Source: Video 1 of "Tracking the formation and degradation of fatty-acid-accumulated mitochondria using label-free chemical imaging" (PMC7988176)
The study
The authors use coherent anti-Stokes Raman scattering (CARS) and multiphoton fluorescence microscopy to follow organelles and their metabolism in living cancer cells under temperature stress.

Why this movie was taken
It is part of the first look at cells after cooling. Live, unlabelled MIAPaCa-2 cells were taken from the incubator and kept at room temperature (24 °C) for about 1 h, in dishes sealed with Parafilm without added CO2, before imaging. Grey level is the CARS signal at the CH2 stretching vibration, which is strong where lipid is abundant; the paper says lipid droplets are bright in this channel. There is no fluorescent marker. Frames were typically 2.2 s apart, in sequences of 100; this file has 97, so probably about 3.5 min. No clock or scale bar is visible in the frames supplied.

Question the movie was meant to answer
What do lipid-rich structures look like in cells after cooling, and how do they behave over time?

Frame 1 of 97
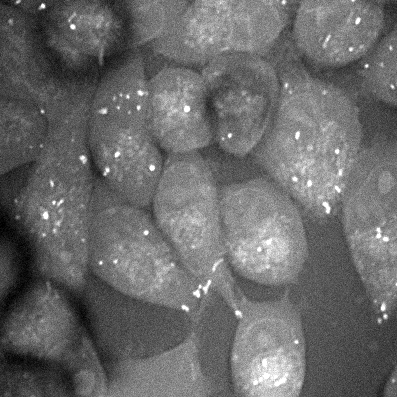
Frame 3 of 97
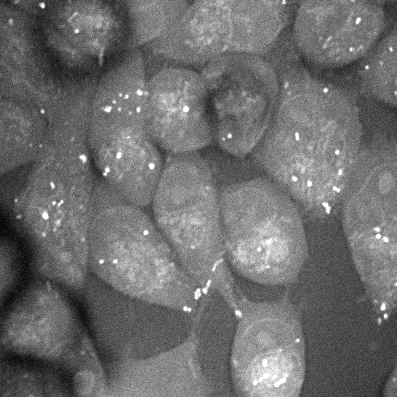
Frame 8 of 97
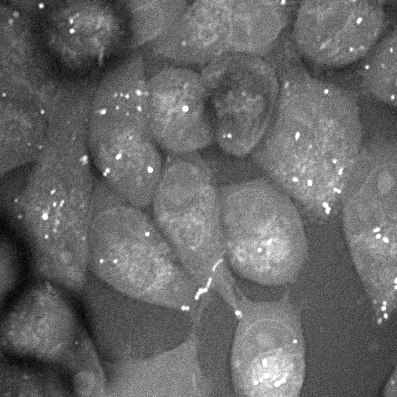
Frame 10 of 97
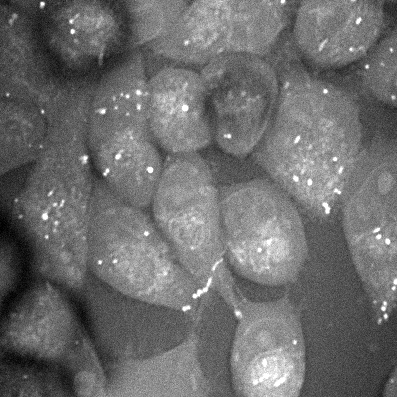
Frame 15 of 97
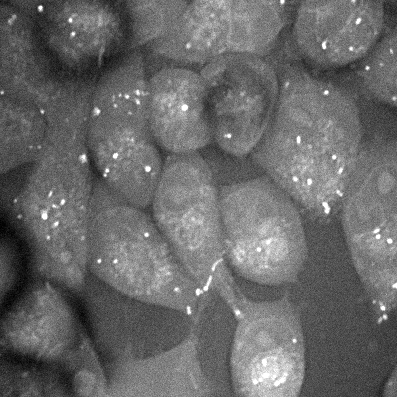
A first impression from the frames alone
The rods look like one uniform class of stiff bodies: crystals or bacteria need excluding as well as mitochondria. Seen: the rods are smooth, of broadly similar length and width in different cells, unbranched, and mostly keep their length while they swing, slide or tilt. The flat cell has rods but almost no round droplets. Most cells have many droplets and no rods. One flat-cell rod turns from along the cell to nearly crosswise by about frames 39-42. Established knowledge: mitochondria usually vary in length, bend and belong to a network, whereas sterol crystals are rigid and rod bacteria are uniform and sometimes lie end to end, like the pair at the contacts before frame 36. Inference: lipid-loaded mitochondria remain likely given the study's framing, but shape alone does not separate these possibilities. Some bending in the flat cell argues against a crystal there.

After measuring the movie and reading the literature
Mostly straight lipid rods; one elsewhere folds
The bright rods in these cooled cancer cells share a similar thickness but not one length and mostly look straight here, while in one other cell a rod folds and straightens and three rods turn into bright dots on rewarming, which makes bacteria and hard crystals less likely there but does not settle what the rods are.

The tests that would settle this (DNA dye, 16S PCR, polarisation, fingerprint Raman, a mitochondrial dye on these rods) cannot be run on the files, so identity is inferred.

The first reader saw one uniform, stiff class of rods and asked that crystals and bacteria be excluded. The rods are real: the movie barely drifts and has no repeated frames. Similar width holds, but fitted widths of 0.5-0.7 um are near the optical limit and say little. The four main-field rods I could fit are 2.8-3.6 um long, fairly similar; three in one other cell are 2.0-2.9 um.

Stiffness largely holds in this movie. Of three main-field rods tested against simulated straight ones, two are straight within or close to noise and one bends only modestly. Hooks and curves in two other rods are seen mainly in denoised frames. It fails for one rod in the other cell, filmed raw at 24 C, which folds into an L, compacts and straightens. That is 1 of 5 rods tested.

On rewarming, three rods of that cell become bright dots. Two switch between successive frames; the third, by the paper's arrows the same rod that folded, halves in length in one 2.2 s frame but rounds only about 20 s later. A walled bacterium or a crystal stable at 37 C should not do this. Applying it to the main movie assumes the same kind of object. Signal was fitted for one rod: level across the first step, then lower and erratic, so conservation is not shown.

The source paper shows this movie as Fig 1 and names the rods fatty-acid-loaded mitochondria, citing MitoTracker, ATP synthase antibody, NADH and CARS spectra. It also shows the folding and rod-to-dot change in Fig 4. This partly meets the first reader's refutation test, but the live dye evidence I could see is one arrowed rod, faint in CARS. Bacteria and crystals are not mentioned, so the caution was fair.

A soft ordered-lipid body that melts on warming is not excluded. The abrupt steps favour it over gradual engulfment, but rapid rounding of a mitochondrion fits equally, and collapses spread over at least 53 s and the dye signal count against melting.

Verdict: observation partly confirmed. Mitochondria about 70%, meltable lipid 15%, droplet chains 5%, bacteria 4%, hard crystals 3%, other 3%. The rods, their identity and their rewarming fate are already in the source paper; what is added is small.

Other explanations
1. Soft ordered-lipid body that melts on warming, possibly inside a mitochondrion, about 15%. Needs polarisation-dependent CARS, a fingerprint Raman spectrum and repeated temperature cycles; none exists. For: seen only after cooling (paper), abrupt rod-to-dot steps, signal of one rod roughly level across its first step (1900-2600 before, 2250-2600 at frames 30-34). Against: that signal then reads 1500-1760 at frames 38-46 and 2380-3380 later, so conservation is not shown; collapses spread over at least 53 s, with a fourth at about 765-776 s, unlike one melting point; MitoTracker and NADH.
2. Rod bacteria, about 4%. Needs 16S PCR or a DNA dye; not done. For: smooth, similar widths, end-to-end pair, NADH-band signal; mitochondrial dyes can stain bacteria (established knowledge). Against: folding (1 rod) and collapse (3 rods, 1 cell); antibiotics in medium; paper reports no rods at 37 C.
3. Hard sterol or lipid crystal, about 3%. Needs birefringence; not done. For: two main-field rods straight within noise. Against: folding and collapse in the other cell; autofluorescence.
4. Chains of droplets, about 5% for the main rods. For: elongated objects at the contacts split into dots. Against: isolated rods move as units.
Other or mixed, about 3%.

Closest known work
Nearest: PMC7988176 (opened, the source): same rods, identity proposed and partly tested, folding and rod-to-dot change shown. Left as new: only length and bending measurements on a few rods, the frame-level timing in one cell, and the note that crystals, bacteria or meltable lipid are not discussed.
PMC8802553 (opened in part): cold-induced mitochondrial fission in endothelial cells below 21 C, after hours, reversed by rewarming; same theme, but fluorescence, colder and longer, no lipid loading, re-fusion instead of rounding.
PMC11235264 (search summary only): recovery from cold-induced fission needs 25 C or more.
PMC9607156 (search summary only): sterol-ester droplets can become liquid-crystalline; simulations, not rods in cooled cells.

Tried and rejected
Census of all elongated objects: merges droplets and threads. Raw-frame curvature of flat-cell rod B and the upper contact rod: unstable or includes a tail. Left corner rod gave large bends (median 56 degrees) without a control, so unused. Threshold-based integrated intensity: mask leaks into cytoplasm. Model fit of the collapse: done for 1 of 3 rods, unreliable from frame 36 with some saturation. My earlier statement that all three rods became dots within a few seconds was too strong: one took about 20 s. 'Neither uniform nor stiff' was also too broad for the main movie and is withdrawn.

